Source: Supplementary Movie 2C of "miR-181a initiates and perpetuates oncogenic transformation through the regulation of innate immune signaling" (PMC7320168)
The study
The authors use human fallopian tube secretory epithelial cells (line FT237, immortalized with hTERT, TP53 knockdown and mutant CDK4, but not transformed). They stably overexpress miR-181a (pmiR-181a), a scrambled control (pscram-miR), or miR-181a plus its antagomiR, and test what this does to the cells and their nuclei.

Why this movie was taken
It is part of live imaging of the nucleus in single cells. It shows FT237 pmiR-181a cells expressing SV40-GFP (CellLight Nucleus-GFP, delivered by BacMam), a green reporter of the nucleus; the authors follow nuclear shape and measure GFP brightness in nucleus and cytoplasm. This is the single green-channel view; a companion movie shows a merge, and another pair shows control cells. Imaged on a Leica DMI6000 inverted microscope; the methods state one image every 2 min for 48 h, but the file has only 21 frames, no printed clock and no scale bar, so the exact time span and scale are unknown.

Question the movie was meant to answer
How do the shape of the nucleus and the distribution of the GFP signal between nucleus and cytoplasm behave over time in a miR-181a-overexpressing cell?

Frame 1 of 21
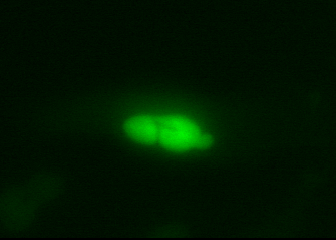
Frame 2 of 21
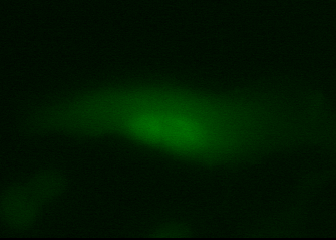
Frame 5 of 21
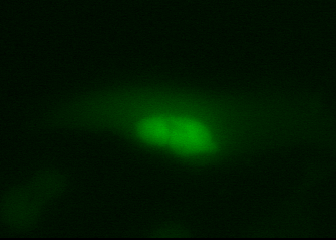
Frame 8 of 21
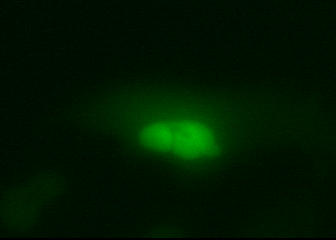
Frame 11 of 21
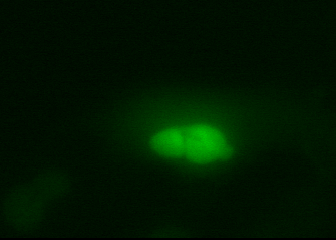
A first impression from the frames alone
Nucleus loses its reporter in one frame interval and then regathers it, without mitosis. Frames: both lobes dim sharply between frames 1 and 2 while GFP appears throughout the stretched cytoplasm. The lobes then refill as the cytoplasm fades, and the faint neighbours stay about constant. Established knowledge: this is the signature of transient interphase rupture followed by resealing and importin-driven re-import. The background asks about GFP distribution but does not mention rupture. Inference: excess miR-181a may weaken the envelope, but one cell cannot show it.

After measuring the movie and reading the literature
A nucleus leaks its contents, then refills
In one filmed cell the glowing nuclear protein spills from the nucleus into the cell between two pictures and gathers back over the next 19 without division; this fits a temporary break in the nuclear wall, which the paper itself filmed, named and counted.

What this movie cannot test comes first. It has no BAF, cGAS or lamin marker, so the hole, its resealing and the part played by miR-181a in this cell are not seen. There is also no independent repeat: one event in one cell.

That event is plain. Between frames 1 and 2 the nucleus loses 55% of its brightness, the only falling interval of 20. The share of GFP inside the nuclear outline falls from 0.717 to 0.431, GFP outside nearly doubles, and the total falls only 7% and returns. The reporter moved. The neighbours keep their brightness and sharpness, so lamp and focus are not to blame. The first reader was right, except that recovery goes on well past frame 5: halfway at about frames 6-7, and back to the starting value only at frame 21.

The merge shows the cell flat, undivided and with both lobes kept. One other pmiR-181a cell before mitosis (63 intervals) and two control cells (35 and 9 intervals) show no comparable drop. These are too few to compare rates.

Some measurements go against a simple refill. Cytoplasm 18-45 px out never falls back, leaving that ratio at 14.7 against 20.3 at the start. A fixed patch on the right ends bright as the nucleus approaches, the left patch clears partly because the cell withdraws, and a ring in the merge missed the cytoplasmic gain. Early refilling is seen; how much of the later rise is re-import and how much is retraction is untested. Rupture remains by far the best reading, about 95%.

It is not new. The file is titled 'nucleus rupture', Fig. 3b appears to show this cell, and Fig. 3c,d count ruptures in 80, 86 and 92 cells, with 2% against 50% in the text and PML as a second, static marker. The first reader's count has thus largely been done, though not with BAF or cGAS. The nearest other paper opened, PMC5527285, used the same criterion in HeLa cells, 56 events in 292 cells. Supplementary Figs. 2-3 were not available to me.

What is left is a tip bleb with less contrast after the event than predicted. The model misfits and frame 2 is unreadable, and rupture at blebs is known.

Verdict: real, largely read correctly, and the purpose of the source movie.

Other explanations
Focus loss at frame 2 (about 1%): tested. Phase sharpness of the neighbours is 2.33 in frames 1 and 2, and the neighbours' GFP edge is 0.18 and 0.17. Bleaching, lamp or exposure change (under 1%): neighbour and background are constant, total falls 7% and returns. Mitotic breakdown (under 1%): in 1A and 1B the cells round up and divide; this one does not. Leak or import block without a hole (2-3%): not excluded, as it needs a large cargo or a repair marker. Splice or another cell (under 1%): same lobes, neighbours and debris throughout. For the refill only, cell retraction and thickening (contributes, share unknown): outside area and left patch shrink as the cell withdraws, but refilling begins in frames 3-6, before most of the retraction seen in the merge.

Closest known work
Nearest: PMC5527285 (opened): sudden mCherry-NLS efflux without mitotic entry in HeLa cells after PPP1R12A loss, 56 events in 292 cells over 4 h, none in 83 controls, average 15 min. Same signature; differs in cell, trigger and the added NES reporter. Source PMC7320168 (opened): the same movie and event, counted. PMC11888350 (opened): NLS-GFP spills and is re-enriched after healing in about 10 min. PMC13761373 (opened): blebs mostly form before rupture and rupture repeatedly. PMC3342953 could not be opened. Left as new: nothing about the event itself; only an unproven bleb change in one cell.

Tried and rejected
Exposure, bleaching, saturation, focus, splice and mitosis were tested and rejected. Threshold-based bleb area was too noisy. The first bleb registration returned no output. In the merges, green-minus-red tracking gave drops in 1A at frames 50, 51 and 60; these fall in mitosis, where the phase halo and tracking disturb it, so only the frames before mitosis were used for the comparison. Complete cytoplasmic clearing was withdrawn as a firm claim. Exponential plus linear fitted better than a single exponential (93 v 513), but it has one more parameter and retraction affects it, so no kinetic claim is kept. Timing: 2A and 2B carry clocks at 2 min per frame; if 2C matches, half recovery is about 8-10 min after the drop, but 2C has no clock.

